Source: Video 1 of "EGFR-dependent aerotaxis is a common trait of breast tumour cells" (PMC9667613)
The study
The authors confine clusters of breast cells under glass, where respiration uses up oxygen and sets up an oxygen gradient around the cluster, and test how cells from fresh tumours and from cell lines behave.

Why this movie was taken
It is the reference case, with MCF10A, an immortalised, non-transformed human breast epithelial line. About 4,000 cells were plated as a 1 µL drop in a well of a 96-well plate, left to adhere, then covered with a 6 mm glass coverslip in liquid medium, with no inhibitor mentioned. Single panel, Incucyte 4X bright-field, no fluorescent marker; grey levels only show cell outlines. Printed clock 0 to 48 h, 25 frames (about 2 h apart if evenly spaced). Scale bar 0.5 mm.

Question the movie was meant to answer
Does the distribution of the confined cells change over 48 h, and if so where, when and in what manner?

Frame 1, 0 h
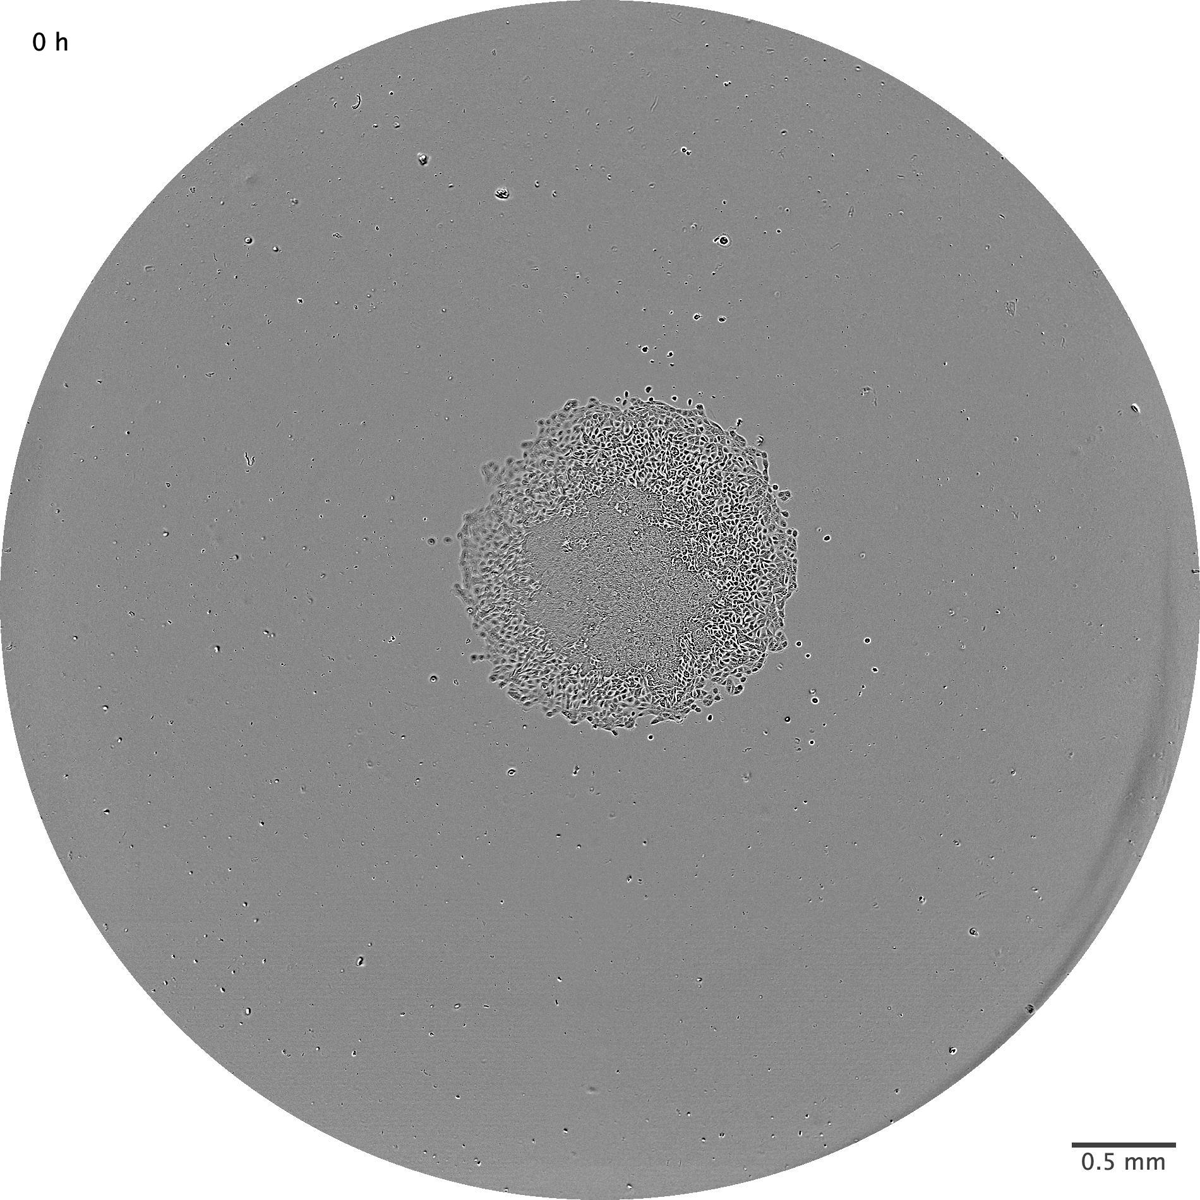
The system is a small island of adherent breast epithelial cells, presumably MCF10A, trapped in a thin liquid film between plastic and glass. Elsewhere, MCF10A cells form cohesive sheets through E-cadherin junctions and migrate collectively when they have free space. Here their mitochondria consume oxygen, which can be replaced only by diffusion from the coverslip's rim, so the island's centre should become hypoxic while its edge stays better supplied; in the same kind of assay, confined MCF10A cells rapidly made deep hypoxia with a steep oxygen gradient at the cluster's periphery [PMC6208388]. The experiment asks whether non-transformed cells respond to this self-made gradient by moving outward; crowding, free space, nutrients and secreted factors could also bias them.

At 0 h the cells still occupy the footprint of the plated drop, a roughly round island about 1.6 mm across in a nearly 6 mm field. Around its periphery the cells are individually outlined, polygonal to elongated, and tightly packed, with some loosening at the margin. Only scattered rounded cells or particles lie beyond, so no organised outward migration has begun. In the central zone, about 0.9 mm wide, only a fine, faint grain remains and cell borders are hard to resolve. The cells there are probably packed even more densely, which would leave little contrast between neighbours; flattening, damage or loss is also possible. Squeezing by the glass is less likely, since a 7-10 µm layer of medium separated confined MCF10A cells from the coverslip elsewhere [PMC6208388]. This zone cannot be read as hypoxia, because nothing here reports oxygen.

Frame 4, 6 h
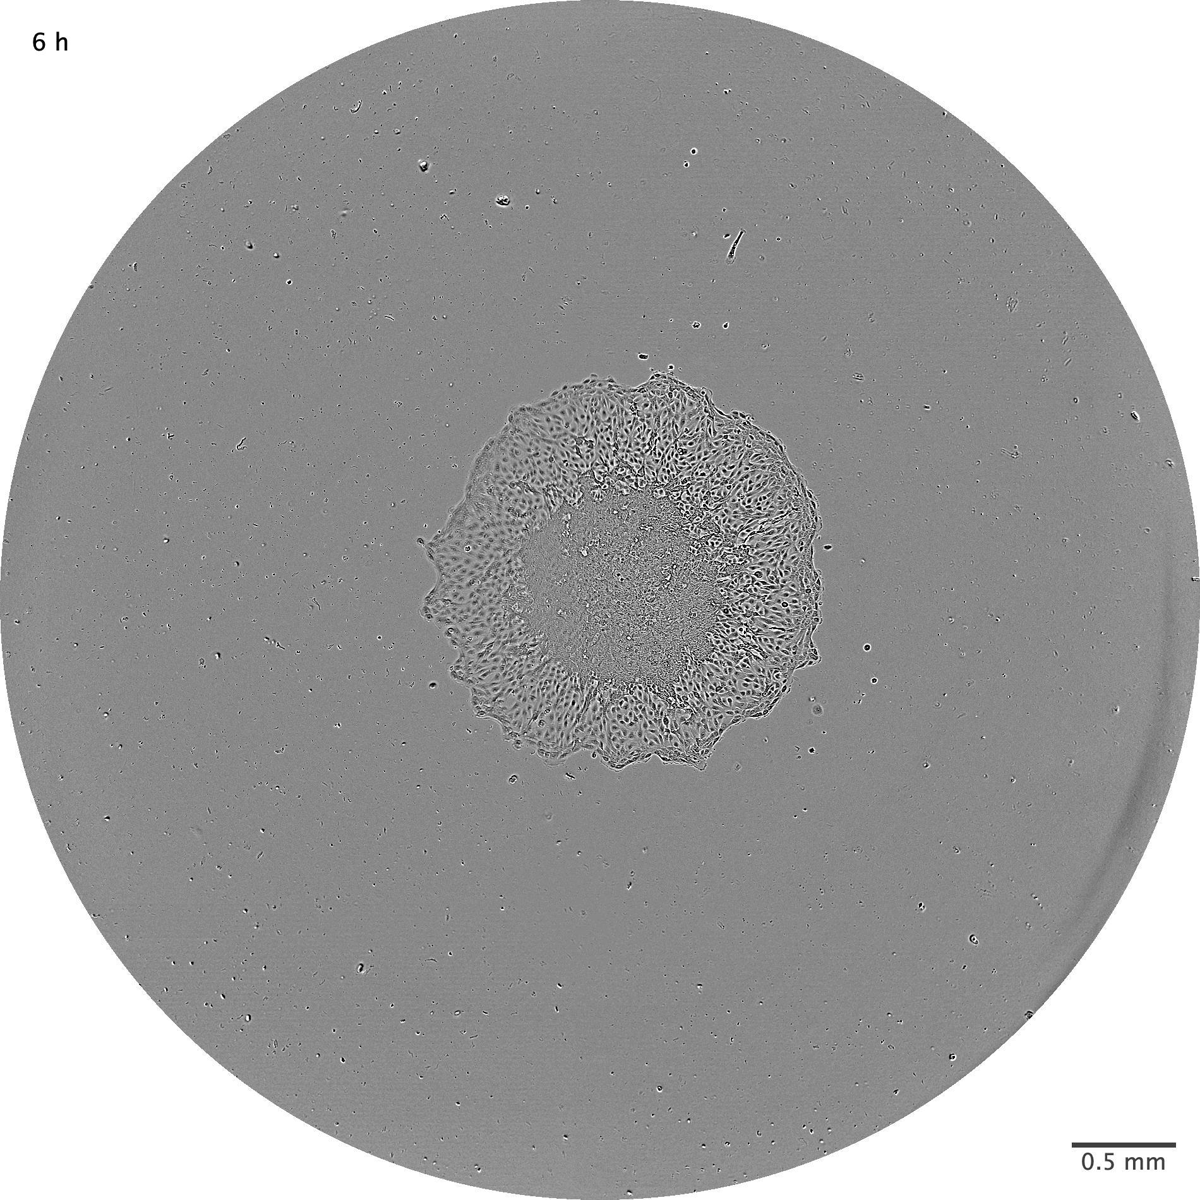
The island is now spreading outward as a cohesive sheet, nearly equally in all directions. Its diameter grows steadily from about 1.6 to 1.9 mm, so the margin advances roughly 25 µm per hour. By 2 h most of the loose cells at the rim have joined or been overtaken by a continuous front; by 6 h cells behind it are larger, less crowded and often stretched radially. This suggests that rim cells crawl and pull on followers through their junctions. Spreading and migration probably explain most of the expansion, since proliferation alone would not thin the packing.

The front becomes scalloped, with flattened cells aligned along the edge between blunt points. In other epithelia, such margins can carry a tensile actomyosin cable. The central zone barely widens but grows more granular, with clumped cells or debris at its border, making cell stress or damage more plausible. Early outward movement fits oxygen-guided migration, but also simple release into free space.

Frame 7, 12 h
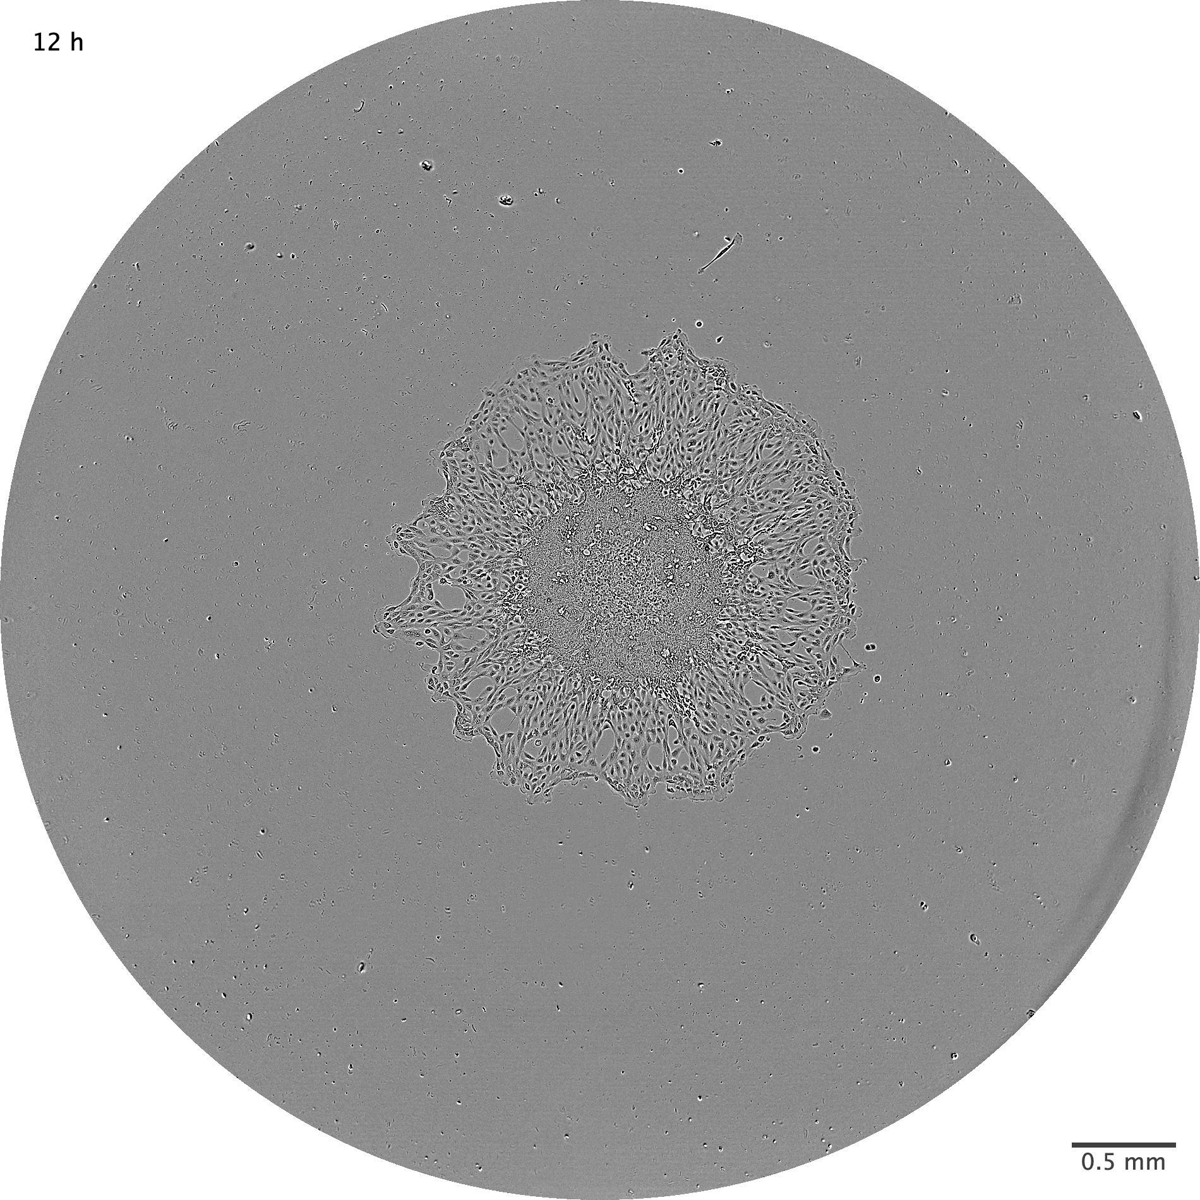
The sheet keeps spreading outward, and its junctions now seem to be yielding to the pull of its own rim. Its diameter grows from about 1.9 to 2.2-2.3 mm, with the front still moving at roughly 25-30 µm per hour. Clear cell-free gaps appear just behind the front by 10 h, then enlarge and multiply by 12 h, bordered by radially stretched cells. Rim cells therefore probably advance faster than followers or division can fill the space. Tension best explains the gaps, since growth pressure would close them; weakened adhesion or local cell loss could contribute.

The front stays mostly continuous, but its points extend and the arcs between them deepen, so traction may be concentrating at the tips. The central zone barely changes in width, but it starts to change from its middle: small, rounded, dark-edged cells become distinct there, while the zone's outer part stays finely textured. Cells farthest from the oxygen supply may be rounding up or piling together first, although sharper focus exaggerates the texture. The cells still span from centre to rim, so no separate migrating ring has formed. Sustained outward movement still cannot separate oxygen guidance from free-space spreading.

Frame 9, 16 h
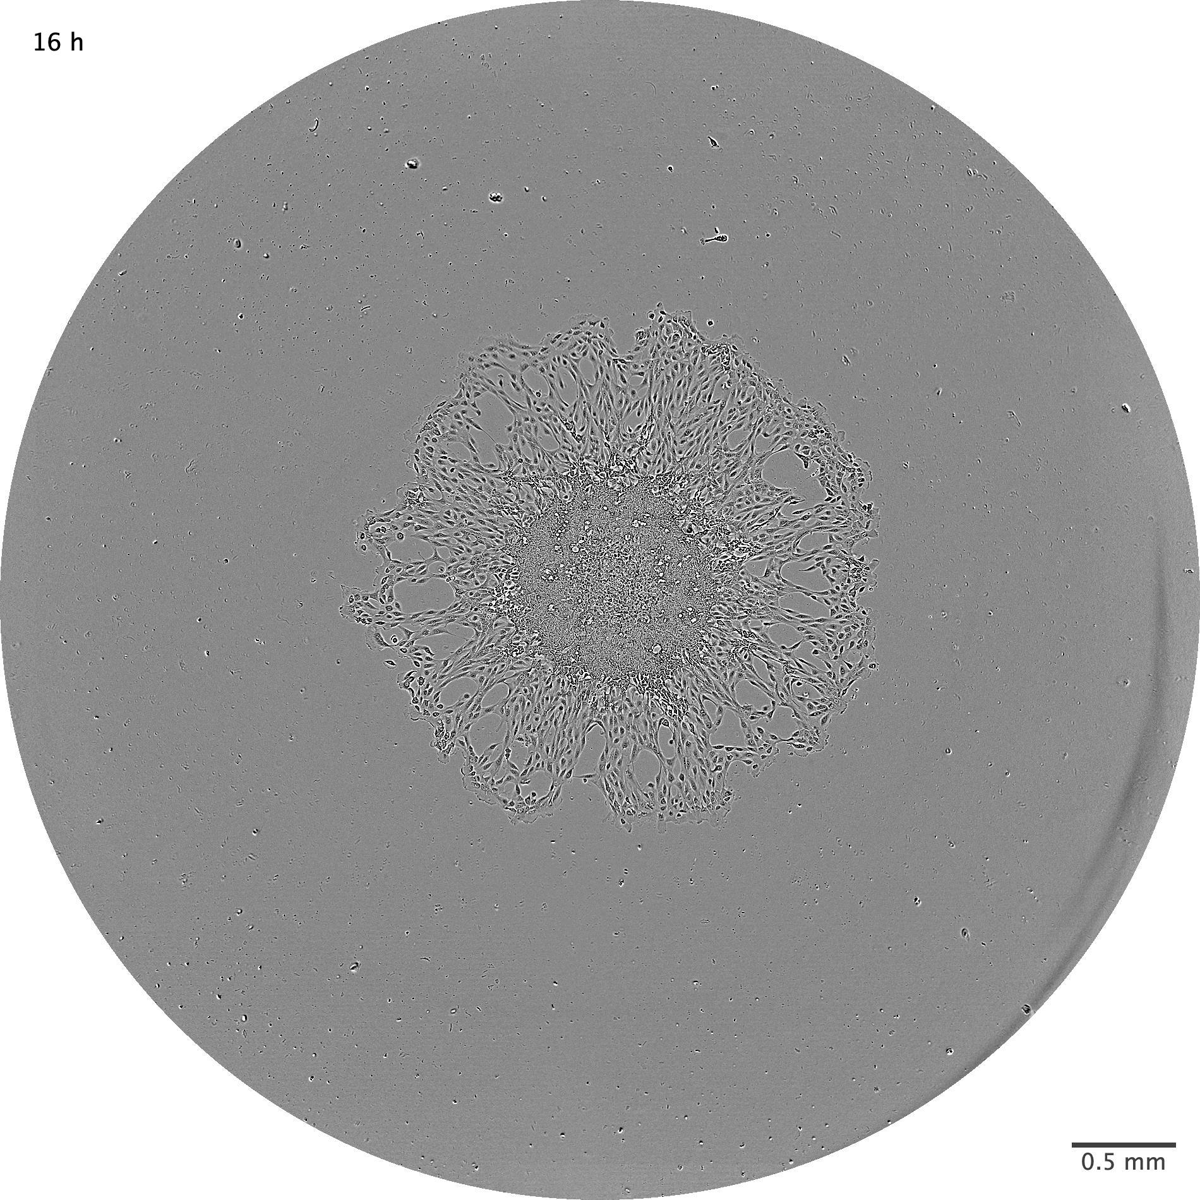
The sheet is changing from a continuous layer into a rim of cells tethered to the centre by radial strands. Its diameter grows from about 2.3 to 2.5-2.6 mm, so the front holds its pace of roughly 25-30 µm per hour while gaps enlarge and multiply behind it. Some reach 0.2-0.3 mm, separated by bundles of stretched cells; one near the margin appears to have broken through the rim, leaving a cleft. Followers probably cannot supply cells fast enough, so junctions hold along strands and yield between them.

The gaps weaken a pure free-space explanation: cells beside them have open substrate, yet the holes widen rather than close. An outward bias, perhaps towards oxygen, would fit, as reported for confined mammary cells elsewhere [PMC6208388], but tension alone could also prevent closure. The central zone, now about 1 mm wide, gathers scattered bright bodies and small dark-edged cells, the latter mainly in its middle, so its cells are probably rounding up; crowding, stress or death could each do this. Strands still connect it to the rim, so a ring is only emerging.

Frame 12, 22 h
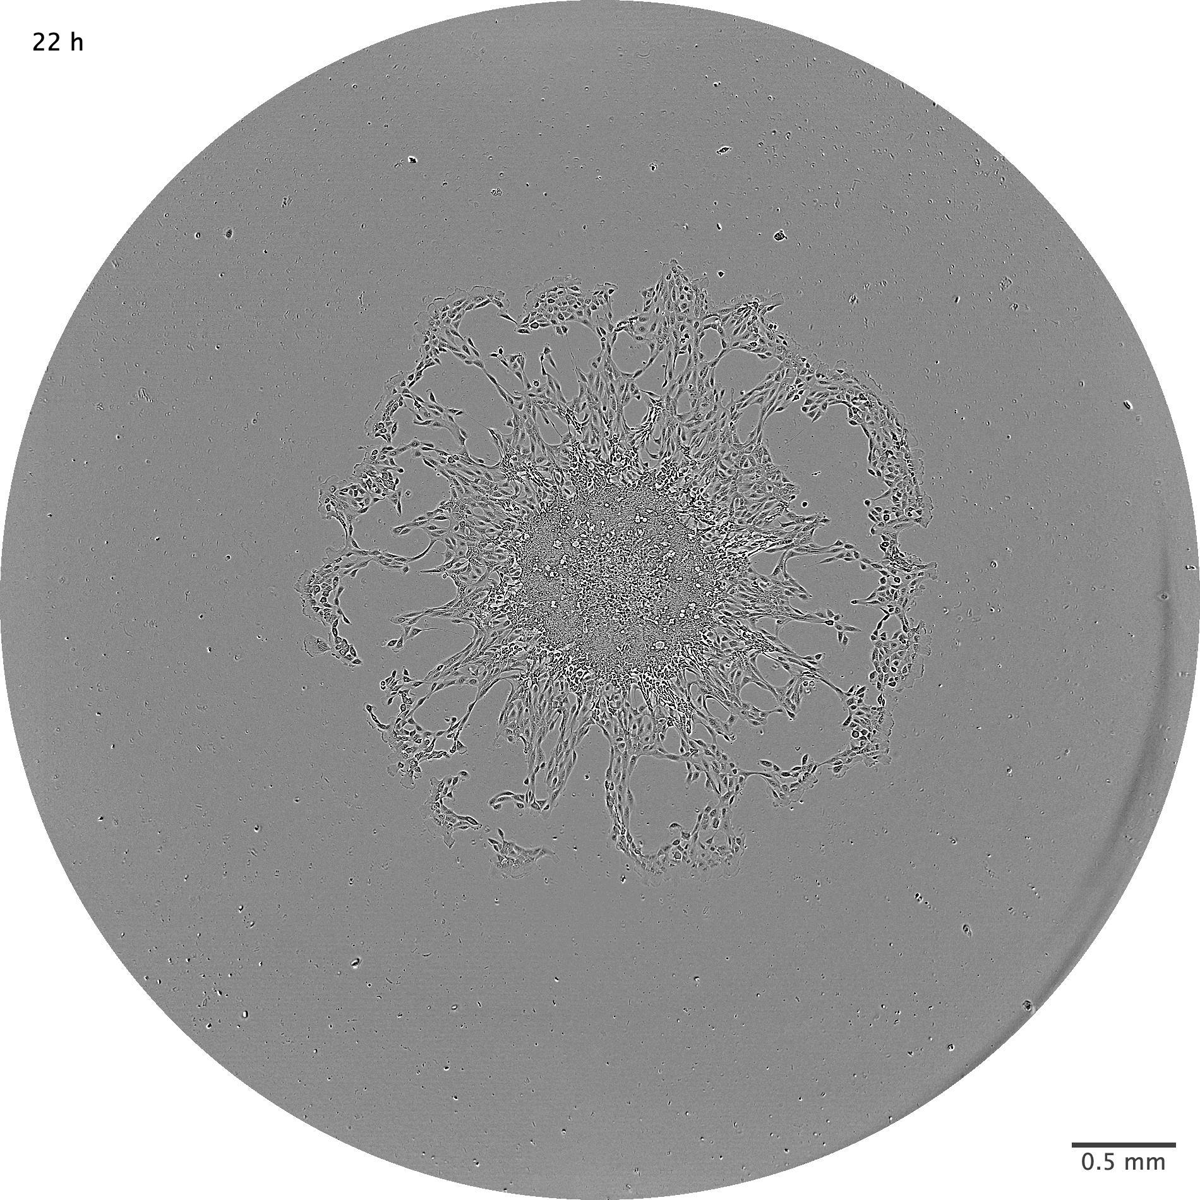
The outer band of cells is now separating from the central mass, so the emerging ring has become real, though patchy. Many radial strands part and neighbouring gaps merge, some reaching about 0.5 mm. The rim remains as curved chains and clusters of cells joined side to side. The junctions that give way are mainly those linking rim to followers, probably because they carry the greatest radial tension.

The diameter grows from about 2.5-2.6 to 3.0 mm, or 35-40 µm per hour at the front, slightly faster than before, perhaps because broken tethers no longer restrain it. A rim fragment freed by 20 h has moved farther out by 22 h, so pressure from behind cannot be driving it. Freed clusters do not visibly turn back into the gaps, favouring an outward cue such as oxygen, although retained front-rear polarity could do the same. Severed inner strands advance little, and the central zone stays near 1 mm wide and granular.

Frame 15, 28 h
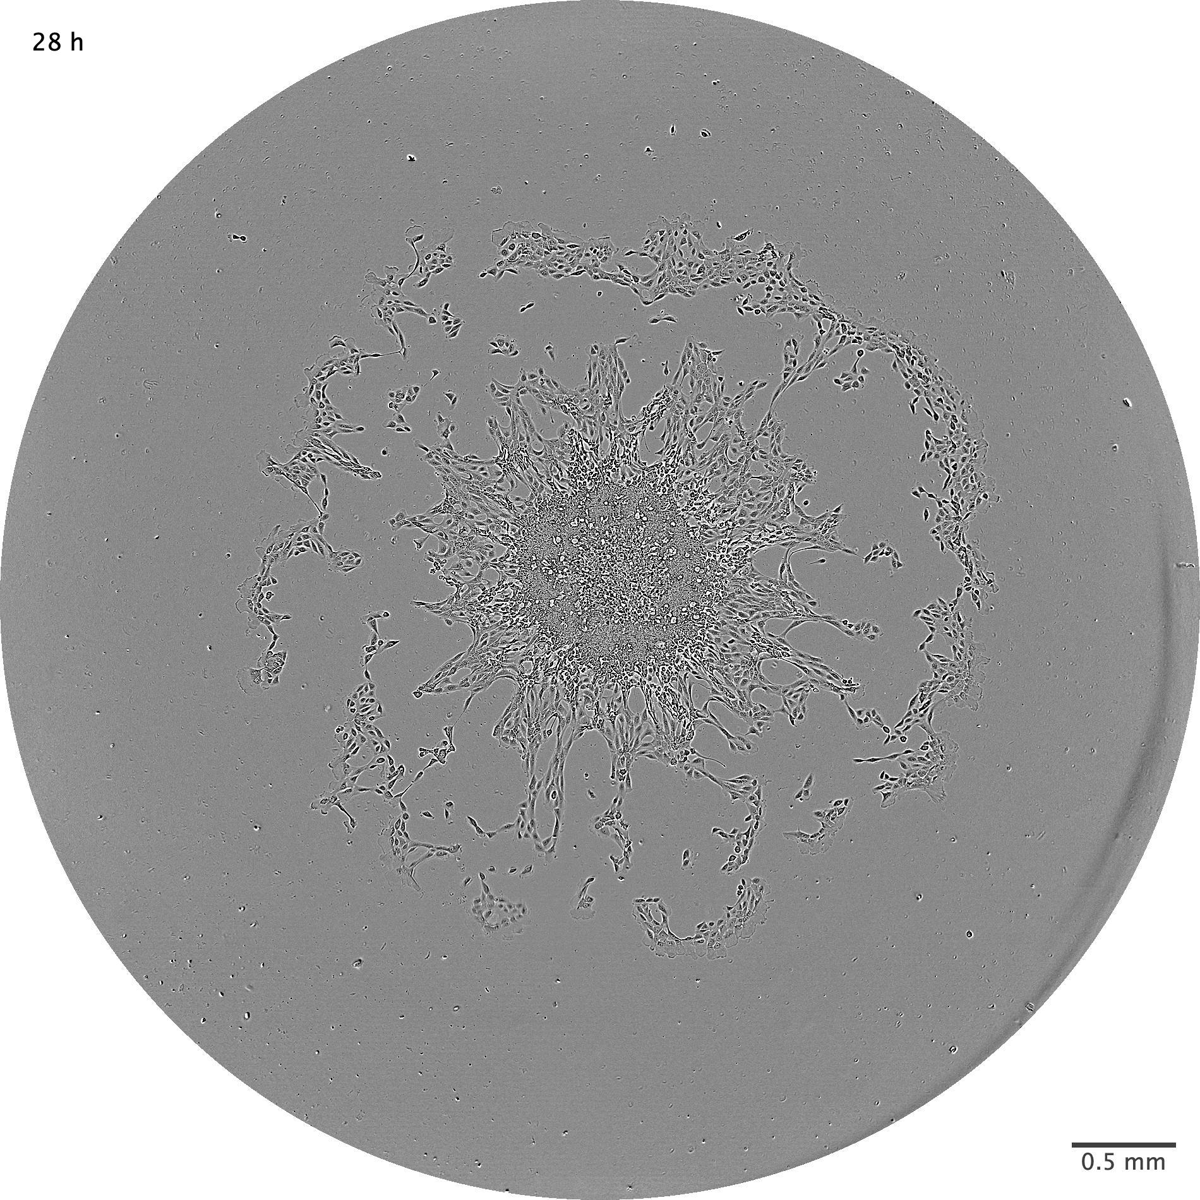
The epithelium has now largely split into two populations: a migrating ring and a slower central mass. Between 22 and 26 h most remaining radial tethers part, including the broad fan at the top, and by 28 h only a few strands reach the rim. The ring grows from about 3.0 to 3.6 mm, so its front averages roughly 50 µm per hour, faster than before, which fits release from rearward drag. A detached arc on the lower side still moves outward.

Rim cells keep their lateral contacts better than their rearward ones: the upper fragments join into one long arc about 0.2 mm thick, while the opposite side stays broken. The band stays narrow with a largely empty gap behind it, which argues against random dispersal and favours a shared outward cue, perhaps oxygen, or persistent polarity. Inner strand tips advance more slowly, one by only about 20 µm per hour, and leave small stranded clusters, so low oxygen or damage may limit the inner cells. The core stays near 1 mm wide, but its patch of rounded, dark-edged cells now fills much of the middle and bright bodies collect around it, so the inner cells are still changing in place.

